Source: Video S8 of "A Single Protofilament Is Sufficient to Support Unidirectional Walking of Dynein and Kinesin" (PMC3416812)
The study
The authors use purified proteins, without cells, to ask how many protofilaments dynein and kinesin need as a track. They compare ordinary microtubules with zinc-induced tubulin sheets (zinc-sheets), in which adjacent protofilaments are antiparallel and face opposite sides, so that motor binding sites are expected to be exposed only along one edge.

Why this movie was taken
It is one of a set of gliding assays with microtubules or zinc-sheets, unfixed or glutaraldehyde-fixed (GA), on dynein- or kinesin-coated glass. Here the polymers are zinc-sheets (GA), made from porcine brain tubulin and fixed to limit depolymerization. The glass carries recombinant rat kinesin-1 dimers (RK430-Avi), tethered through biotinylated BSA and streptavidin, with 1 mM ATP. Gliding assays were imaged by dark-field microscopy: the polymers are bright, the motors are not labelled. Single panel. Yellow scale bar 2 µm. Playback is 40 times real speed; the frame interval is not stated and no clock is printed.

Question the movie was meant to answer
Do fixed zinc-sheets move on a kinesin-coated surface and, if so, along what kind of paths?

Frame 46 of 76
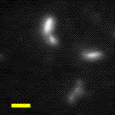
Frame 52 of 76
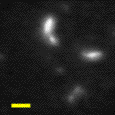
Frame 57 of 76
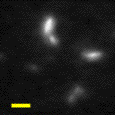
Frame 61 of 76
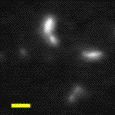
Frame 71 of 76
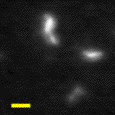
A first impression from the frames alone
Kinesin-driven turning flips from anticlockwise to clockwise at similar strength, without a reversal of travel. Rough positions read from the contact sheets give an anticlockwise heading change of about 10-12 degrees per frame over frames 47-53. After an almost straight stretch, the sheet turns clockwise by about 10-12 degrees per frame from frame 55 to 76. Speed stays near 0.5 µm per frame and there is no U-turn. A similar turn of opposite sign suggests a mirror change in one object rather than random wandering. Inference from zinc-sheet geometry: rolling about the long axis would move the active edge to the other side of the heading while keeping the direction of travel, whereas an end-over-end flip should also reverse travel. A rolled fixed bend predicts the same thing, so the mechanism stays open.

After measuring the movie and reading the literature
Gliding tubulin sheet changes its turning direction
One small chemically fixed tubulin sheet pushed by kinesin motors circled anticlockwise almost twice, stalled on a larger sheet, then left and soon settled into a clockwise turn without slowing or reversing, a kind of path the authors' own legend already calls a figure eight.

Zinc-sheets are flat tubulin polymers thought to offer kinesin one protofilament along one edge. In Video S8 one small fixed sheet glides on kinesin-coated glass. Does its turning sense truly flip, and does that reveal rolling?

The test that rolling needs, a sheet with a marked face or edge, cannot be run on this movie, so the mechanism is untested. What is seen is one switch in one sheet. Tracked by Gaussian fitting, it circled anticlockwise almost twice on a 2 µm radius (κ about +0.5 /µm), then stalled on a larger faint sheet. It emerged still turning anticlockwise (+0.54 /µm, frames 46-52), ran straight near frame 53, then turned clockwise to the end (-0.33 /µm). Speed stayed near 0.5 µm per frame, without reversal. A single switch near frame 52 fits far better than constant or steadily drifting curvature (BIC -232 against -103 and -128). Drift and exposure changes do not explain it.

'Similar strength' is partly right. Just before and after the switch the ranges overlap (0.45-0.80 and 0.36-0.54 /µm), but the clockwise turn weakens later and over the whole arc is about 0.6 as strong. This neither proves nor excludes a mirror change. The sheet's peak was dimmer after the contact, but its flux partly recovered, so lost material is not shown.

Some evidence points outside the sheet. A second faint particle was turning clockwise at about the same time, and the switch happened on glass not crossed before. Against this, at frame 51 the sheet was within 0.1-0.4 µm of its earlier anticlockwise paths.

None of three objects tracked in three other movies switched (S3, S6, S7), and no other movie shows fixed sheets on kinesin.

The best inference, at about 0.45, is that the sheet changed its engagement with the motors after the encounter, though the switch came about 3 µm later. Ordinary heading fluctuation is the main rival; rolling remains possible at about 0.15.

The paper already reports the behaviour: the S8 legend reads 'Circular and figure eight trajectories are observed'. Fig. 2A plots unfixed sheets bending both ways, and Fig. S3H's unsigned curvatures for fixed sheets cover these values. Related papers describe highly curved protofilament bundles, gliding single protofilaments and sinusoidal microtubule paths. What is added here is a signed curvature and a time for one event.

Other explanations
1. Rolling about the long axis, moving the active edge to the other side (first reader): about 0.15. For: no reversal of travel, fast switch, and strengths that overlap just before and after it. Against: clockwise κ over the whole arc is only 0.5-0.65 of the anticlockwise; rolling is never seen. The needed test, a marked face or edge, cannot be run.
2. Ordinary heading fluctuation from motors catching the leading tip: about 0.27. For: irregular paths with sign changes in Fig. 2A; broad unsigned curvatures for fixed sheets on kinesin; weakening clockwise κ; n = 1. Against: about 185 degrees of one-signed turning over frames 54-73, and two steady earlier loops.
3. Local surface pattern, or a shared influence such as flow: about 0.10. For: a second faint particle also turned clockwise at frames 42-53 (κ -0.17 to -0.28), and the switch itself (frames 52-56) lay on glass the sheet had not crossed. Against: at frame 51, where κ began to fall, it was 0.1-0.4 µm from its two earlier paths, which kept turning anticlockwise; speed unchanged.
4. Different object after frame 44, or a cut: about 0.03 as a cause, since the switch lies within continuously tracked frames.

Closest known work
Nearest: PMC3416812 (opened). Same movie; legend names figure-eight paths; Fig. 2A shows both signs of bend. Left as new: only the signed curvature, its timing and the size comparison.
PMC5175155 (opened at passages): protofilament bundles glide on kinesin with high curvature and form rotating rings; no switch in passages read.
PMC5522458 (opened at passages): single protofilaments gliding under high-speed AFM, not curled; microtubules change direction on splitting.
PMC10505170 (opened at passages): segmented microtubules follow sinusoidal paths on kinesin because segments differ in speed; a different cause.
PMC4569553 (search abstract only): long-axis rotation of gliding microtubules, with a method that might test rolling.
PMC12056559 (search abstract only): simulated pinned filaments reverse rotation; pinned, not free.

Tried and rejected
Rejected: constant and linearly drifting curvature (a first fit of both in a check failed to converge and was redone). Rejected as causes: drift, exposure dips, duplicate frames. Inconclusive: axis against heading, because the blob is nearly round (aspect about 1.1-1.9). Inconclusive: material left behind. Faint-sheet flux relative to the horizontal sheet was 0.52-0.58 before and 0.64-0.68 after, but absolute flux rose only about 10% (10778-11173 to 11945-12106, SD 583-852), and mover flux went 4606, 3915, 2811, 3712. My first draft called the clockwise arc clearly wider and said the switch site had been crossed before; both were narrowed on re-reading a check. Searches found no report of a handedness switch in freely gliding sheets, but cover titles and abstracts only.

